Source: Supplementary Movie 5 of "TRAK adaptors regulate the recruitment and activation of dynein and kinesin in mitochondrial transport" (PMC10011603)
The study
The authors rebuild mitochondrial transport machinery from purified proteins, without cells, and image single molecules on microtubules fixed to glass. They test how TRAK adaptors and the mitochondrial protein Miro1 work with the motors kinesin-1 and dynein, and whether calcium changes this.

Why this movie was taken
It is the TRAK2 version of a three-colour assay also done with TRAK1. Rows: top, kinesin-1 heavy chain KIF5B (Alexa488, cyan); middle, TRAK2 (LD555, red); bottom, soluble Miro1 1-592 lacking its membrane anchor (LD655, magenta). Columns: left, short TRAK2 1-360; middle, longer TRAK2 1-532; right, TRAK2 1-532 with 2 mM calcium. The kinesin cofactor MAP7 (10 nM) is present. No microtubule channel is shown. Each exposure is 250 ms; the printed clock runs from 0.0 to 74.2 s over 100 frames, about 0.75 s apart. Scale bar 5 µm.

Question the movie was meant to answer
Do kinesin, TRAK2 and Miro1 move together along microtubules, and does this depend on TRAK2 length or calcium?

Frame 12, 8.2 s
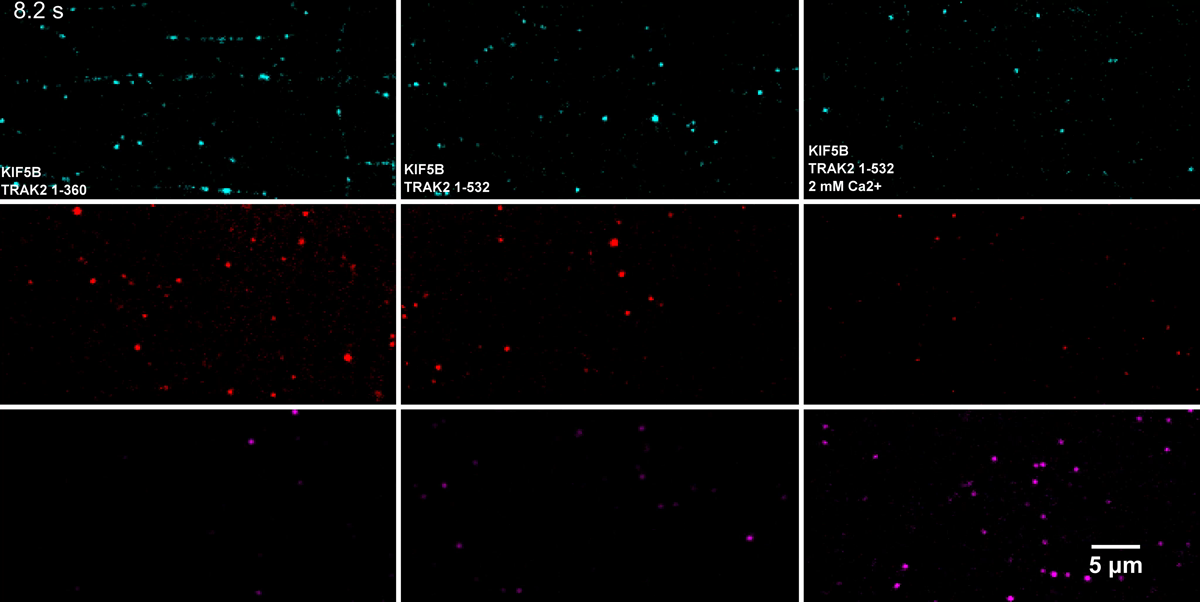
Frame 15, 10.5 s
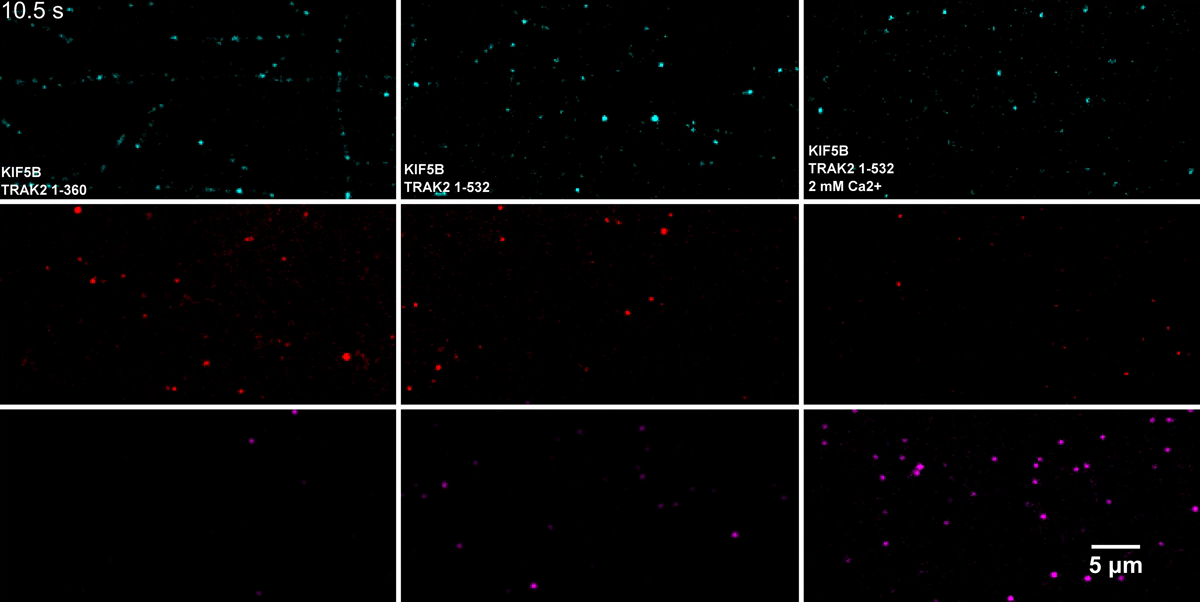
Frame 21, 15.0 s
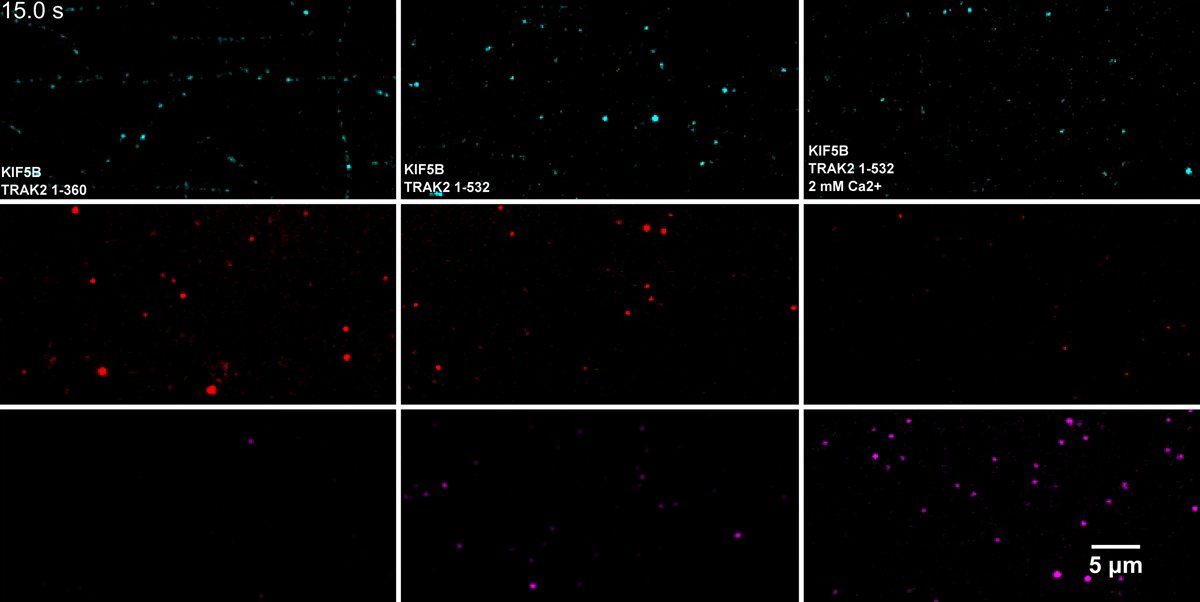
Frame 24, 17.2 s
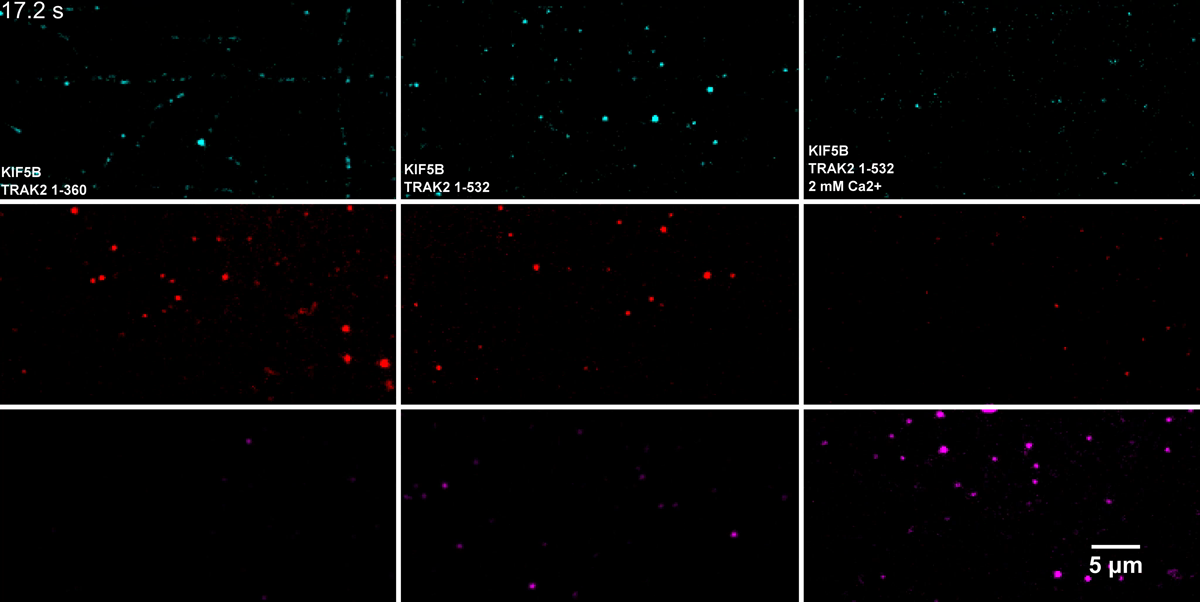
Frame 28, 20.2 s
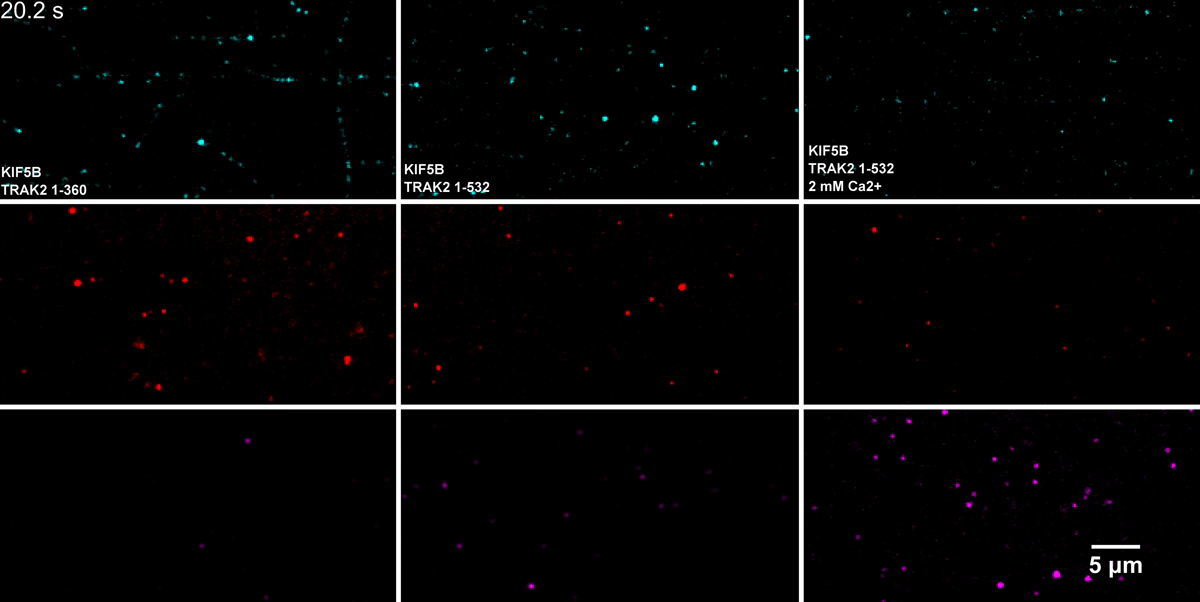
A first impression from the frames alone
Soluble Miro1 slides back and forth along straight lines without TRAK2. Seen: several Miro1 spots step, reverse and return along the same line with very little sideways scatter (10.5, 15.0, 51.8 s; in calcium from 26.2 to 30.8 s), with neither TRAK2 nor KIF5B on them. One-dimensional reversing motion is the behaviour of a protein loosely held on a microtubule lattice. Inference: Miro1 1-592 may bind microtubules weakly by itself or through unlabelled MAP7 or TRAK2. The background treats Miro1 only as a TRAK-binding cargo receptor. If direct, much of the Miro1 in this assay would be lattice-bound and not part of transport complexes.

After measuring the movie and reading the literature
Miro1 slides randomly along microtubules without visible TRAK2
A small minority of spots of the mitochondrial protein Miro1 wander back and forth along single microtubules with no detectable TRAK2 beside them, and the source paper's own kymographs show the same wandering with neither TRAK nor MAP7, although its text never mentions it.

Untested first: nothing here images Miro1 alone on labelled microtubules, so direct binding to tubulin is inferred, and in the calcium field even alignment with microtubules is weak.

Miro1 links mitochondria to motors, and in this assay should travel only when TRAK carries it. In the TRAK2 movie a minority of Miro1 spots instead wander back and forth along straight lines: 11 of 52 lasting tracks at 8 sites with TRAK2 1-532, 4 of 88 at 2 sites in calcium, 1 of 16 with TRAK2 1-360. Some repeats at a site may be one molecule. They roam 1-3 um along a line and scatter only hundredths of a micrometre across it; two-dimensional walks rarely do so. Displacement grows almost linearly with time, with a diffusion coefficient of 0.03-0.05 um2/s.

The colour rows are displaced by several pixels. After correction, 1-532 sliders lie on kinesin-marked lines, though one of 14 does not, while static Miro1 lies off them. TRAK2 is absent from 14 of 14; kinesin stays with one. The TRAK measure works: transported Miro1 in the TRAK1 movie carries strong TRAK1 signal. That movie's TRAK1 1-360 field, lacking the Miro1 site, repeats the wandering in 3 of 56 tracks at two sites, on lines and without TRAK1. With TRAK1 1-532, motion is mostly directed.

The source largely answers what is needed. Fig. 6j and Supplementary Fig. 7c, made without TRAK and MAP7, contain zigzag Miro1 traces beside kinesins that run straight past; Supplementary Fig. 6c shows them with TRAK2 1-360. The text never mentions them. Hidden TRAK2 or MAP7 is therefore not required, though either could contribute in this movie. Weak binding by the Miro1 preparation is the best explanation.

Against it: Fig. 5d without TRAK shows only stationary Miro1; Supplementary Fig. 7c has one directed Miro1 run; the protein carries a tag; and 4 of 14 sliders are very bright, possibly oligomers, though they move no more slowly. One TRAK2 1-360 spot overlapped its Miro1 partner at first.

The reader's wider claim fails: static spots outnumber reversing ones 28 to 11 and 64 to 4, so most lasting Miro1 is not sliding on the lattice and is probably stuck to glass.

TRAK1 is known to diffuse on microtubules (PMC7305210). I found no paper naming this for Miro1. It is a real side observation, already plotted by the authors but unremarked, of modest interest.

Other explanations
1) Miro1 oligomers or aggregates, or the SNAPf-StrepII tag or dye, sticking weakly: ~25%. For: 4 of 14 bright sliders. Against: 10 of 14 are not bright, and the bright ones are no slower (D 0.068 against 0.037). Clipped display prevents molecule counting.
2) Riding on unlabelled or bleached TRAK2: ~10%. For: labelling efficiency is not given for TRAK2, TRAK1 itself diffuses on microtubules (PMC7305210), a TRAK2 spot diffuses near one Miro1 track, and one 1-360 Miro1 spot overlapped TRAK2 at first. Against: 0 of 14 sliders in 1-532 carry TRAK2; wandering occurs in TRAK-free Fig. 6j.
3) Riding on unlabelled MAP7: ~4% as necessary cause. Against: Fig. 6j lacked MAP7. It may still contribute in this movie.
4) Riding on kinesin: <5% generally. For: 1 of 14 stayed with KIF5B. Against: KIF5B is directed, and did not comigrate with Miro1 in Fig. 6j.
5) Drift, linking error or 2D motion: <1%.

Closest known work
Nearest: PMC10011603, the source (opened): same protein and same motion drawn in Fig. 6j, S6c, S7c; neither named nor measured. What is left as new is only the name, the count and D of about 0.03-0.05 um2/s. PMC7305210 (opened, passages on diffusion): TRAK1 alone diffuses on microtubules through its C-terminal region and tethers mitochondria; same behaviour, different protein. PMC11012113 (opened, passages; review): those returned do not describe direct microtubule binding by Miro. PMC4538849 (abstract only): Miro reaches growing tips through Cenp-F, indirectly. PMC10746525 (abstract only): MIRO1-TRAK1 binding. Searches 29-32 and 36 found no report of Miro1 diffusing on microtubules; only PMC titles and abstracts were searched.

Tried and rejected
Kymographs on wrong coordinates were redone from tracks. Drift, 2D diffusion and linking error tested and rejected. Uncorrected comparison of colour rows rejected, since rows are displaced. Per-track best partner shifts were scattered, so only fixed shifts count. My earlier count of 3 sliders in TRAK2 1-360 was too high: two go one way, so 1. A calcium effect was not claimed because display scaling differs between panels. A check failed and a check returned nothing.

